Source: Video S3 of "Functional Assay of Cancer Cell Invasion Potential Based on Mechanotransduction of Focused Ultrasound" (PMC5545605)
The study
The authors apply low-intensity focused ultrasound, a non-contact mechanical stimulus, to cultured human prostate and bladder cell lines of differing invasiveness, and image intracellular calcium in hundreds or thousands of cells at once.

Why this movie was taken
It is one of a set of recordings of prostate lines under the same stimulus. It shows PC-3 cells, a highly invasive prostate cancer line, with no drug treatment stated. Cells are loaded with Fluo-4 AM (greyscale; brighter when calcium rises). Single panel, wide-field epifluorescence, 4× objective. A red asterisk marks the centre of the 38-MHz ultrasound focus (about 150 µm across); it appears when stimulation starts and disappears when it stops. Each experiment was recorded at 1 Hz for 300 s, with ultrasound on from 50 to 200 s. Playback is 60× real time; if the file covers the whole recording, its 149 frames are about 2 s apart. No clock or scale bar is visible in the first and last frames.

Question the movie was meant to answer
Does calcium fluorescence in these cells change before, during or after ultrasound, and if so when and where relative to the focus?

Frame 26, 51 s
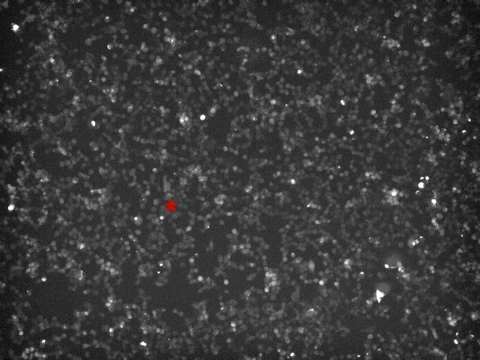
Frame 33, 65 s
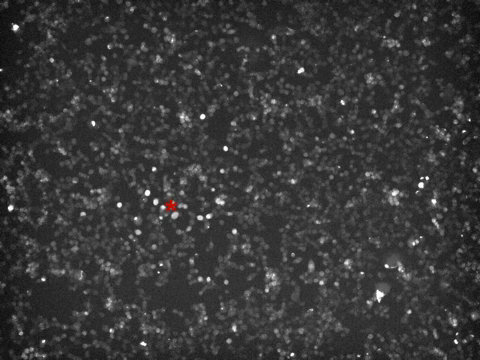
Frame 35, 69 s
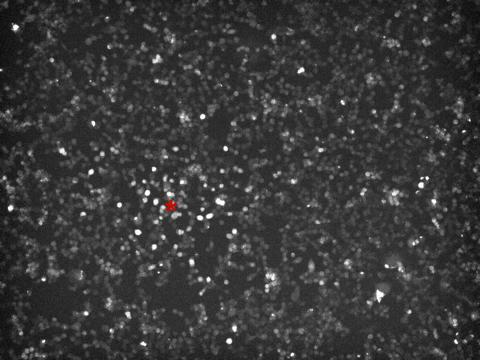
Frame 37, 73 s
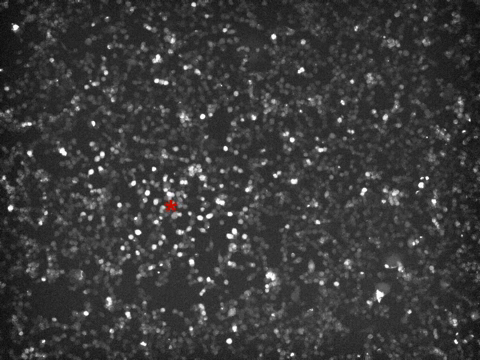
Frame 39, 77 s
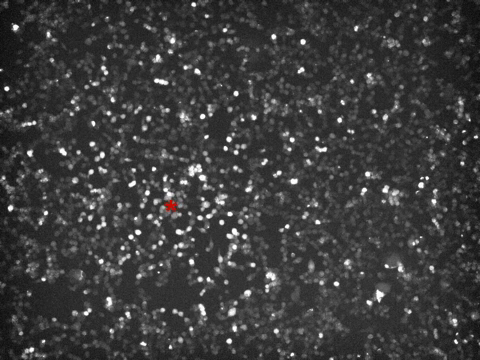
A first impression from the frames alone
Loose cell rafts deform at ultrasound onset and partly return to their earlier shape after switch-off. Seen: the ring and the raft by the gap are distinct through 43 s, then opened or hard to see by 51 s. An open ring and a loop-like raft are recognisable again from about 213-231 s, after the marker disappears, and remain to the end. By eye, the compact bright cell also sits slightly farther from the focus during stimulation and drifts back afterwards, while nearby bright dots hold position. That displacement is very small and needs measuring. My notes described only the onset jolt. Inference: a partly reversible change lasting as long as the ultrasound fits steady streaming or radiation pressure lifting or bending weakly attached rafts well outside the 150-µm focus. That would make flow or shear a stimulus in its own right and a carrier for released ATP. It would also give a rough, label-free readout of adhesion.

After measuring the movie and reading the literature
Ultrasound pushes some loose cells outward, partly reversibly
In one recording of PC-3 cells, switching on the ultrasound shifted about one cell in eight, mostly by a few micrometres and mostly away from the focus, while close neighbours stayed put, and after switch-off the shifted cells crept back only part of the way on average.

No bead, sham or off-focus recording exists, so what pushes the cells is inferred. The movement itself is real, in one PC-3 movie.

At ultrasound onset about 135 of 1,080 matched cells (12.5%) shifted more than half a pixel, 91% of them outward, against 0.6% in a null window. Dense flow agrees: 0.5% of the field moves before, 21% after, 96% outward. Outward shifts are typically 3 µm, at most 17 µm; the farthest clear one lies 1.2 mm from the focus. Still cells sit a median 40 µm from movers, and the whole field shifts at most 0.02 pixel, so this is not drift. The fitted centre lies near the marker, though nearly two standard deviations to one side, and fits better than the image centre.

Most of the shift occurs within about three frames and precedes visible calcium. After switch-off the motion turns inward. Recovery is partial: dense-flow movers regain 55%; a selected 37 regain more. Much slow, non-radial movement accumulates: cells off their starting place rise from 12.5% to 47% by the end, with only 53% of these outward.

Of the named objects, the lower raft clearly returns, though late; the ring only weakly re-forms; the central loop does not; the compact cell returns in one axis. A floating clump by the ring exaggerates its change.

Streaming along the dish floor dragging weakly attached cells is the best inference, resembling creep and slow recovery in PMC7804118. That paper saw little effect with short pulses, which counts against it. Among five other movies, BPH-1 and PNT1A show a small outward shift; RT112/84, DU-145 and T24/83 show no significant mean shift. Weaker attachment in this PC-3 dish would explain that, but adhesion was not measured.

Whether movement triggers calcium is undecided. Near the focus moved and still cells respond alike; in the three outer bins moved cells respond five to six seconds earlier, with weak statistics. DU-145 and T24/83 respond with little displacement, and BPH-1 and PNT1A shift without a wave, so visible displacement is neither clearly needed nor enough. Flow carrying ATP, which the wave requires (PMC7325310), is untested.

The source paper reports debris motion only as false positives; Figures 3 and 8, the two I viewed, plot calcium only. This is a new case of a known physical effect. Beads and a sham run would settle it.

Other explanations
1. Radiation force or substrate/surface waves, about 18%. For: same on/off timing. Against: direct force should stay near the 150-µm focus, but >1 px shifts reach 332 px. The authors' Mylar test concerns the calcium wave, not displacement, so surface waves are not excluded.
2. Stage, focus, thermal or optical distortion, about 5%. For: brightness dips at onset in most movies. Against: at most 0.02 px field shift; still cells a median 40 µm from movers; centre nearer the marker than the image centre.
3. Cell contraction, about 3%. Against: most shift is done by frame 27, before visible calcium at about frame 32-33. Untested for calcium-independent contraction.
4. Calcium brightening or video compression mistaken for motion, about 2% for onset. Against: pre-calcium window, null window and two methods. Brightening does corrupt ring values at frames 41-51.
5. Floating debris alone, about 2%. A drifting clump exaggerates the ring's change, but many single cells shift and return.

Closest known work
Nearest: PMC7804118 (passages opened). Same: streaming shear from a 33-MHz device displaces adherent cells with quick onset, creep, slow recovery (about 40 s) and residual. Differs: HEK293T cells, calibrated shear, surface-wave transducer, weak or negligible effect at pulses of 1 ms or less. Left as new here: an outward map over about a millimetre, a mosaic of moving and still PC-3 cells, and raft deformation, in one movie of this assay.
PMC9583098 (passages opened): Lamb-wave streaming detaches cells to measure adhesion, so the adhesion-readout idea is not new; reversible shifts instead of detachment differ.
PMC7325310 (passages opened): follow-up on PC-3; apyrase and P2 antagonists block the wave, so ATP is needed. Returned passages did not concern streaming; not read in full.
PMC8510583 (passages opened): neurons respond to combined pressure and streaming; micropipette-guided.
PMC3368843 (abstract opening only): focused radiation force and calcium in osteoblastic cells.

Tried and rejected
Drift and focus magnification: rejected. Displacement as a marker of invasiveness: not supported, DU-145 and T24/83 hardly move. Displacement as predictor of calcium timing: inconclusive. Floating clumps as tracers: slow drift seen before and after ultrasound, but calcium hides them during it; only one candidate at onset. BPH-1 close-up: no obvious motion by eye. Gap brightness as dye washout: inconclusive. A check returned nothing and was rerun smaller as a check. Onset timing was not measured separately for each distance.

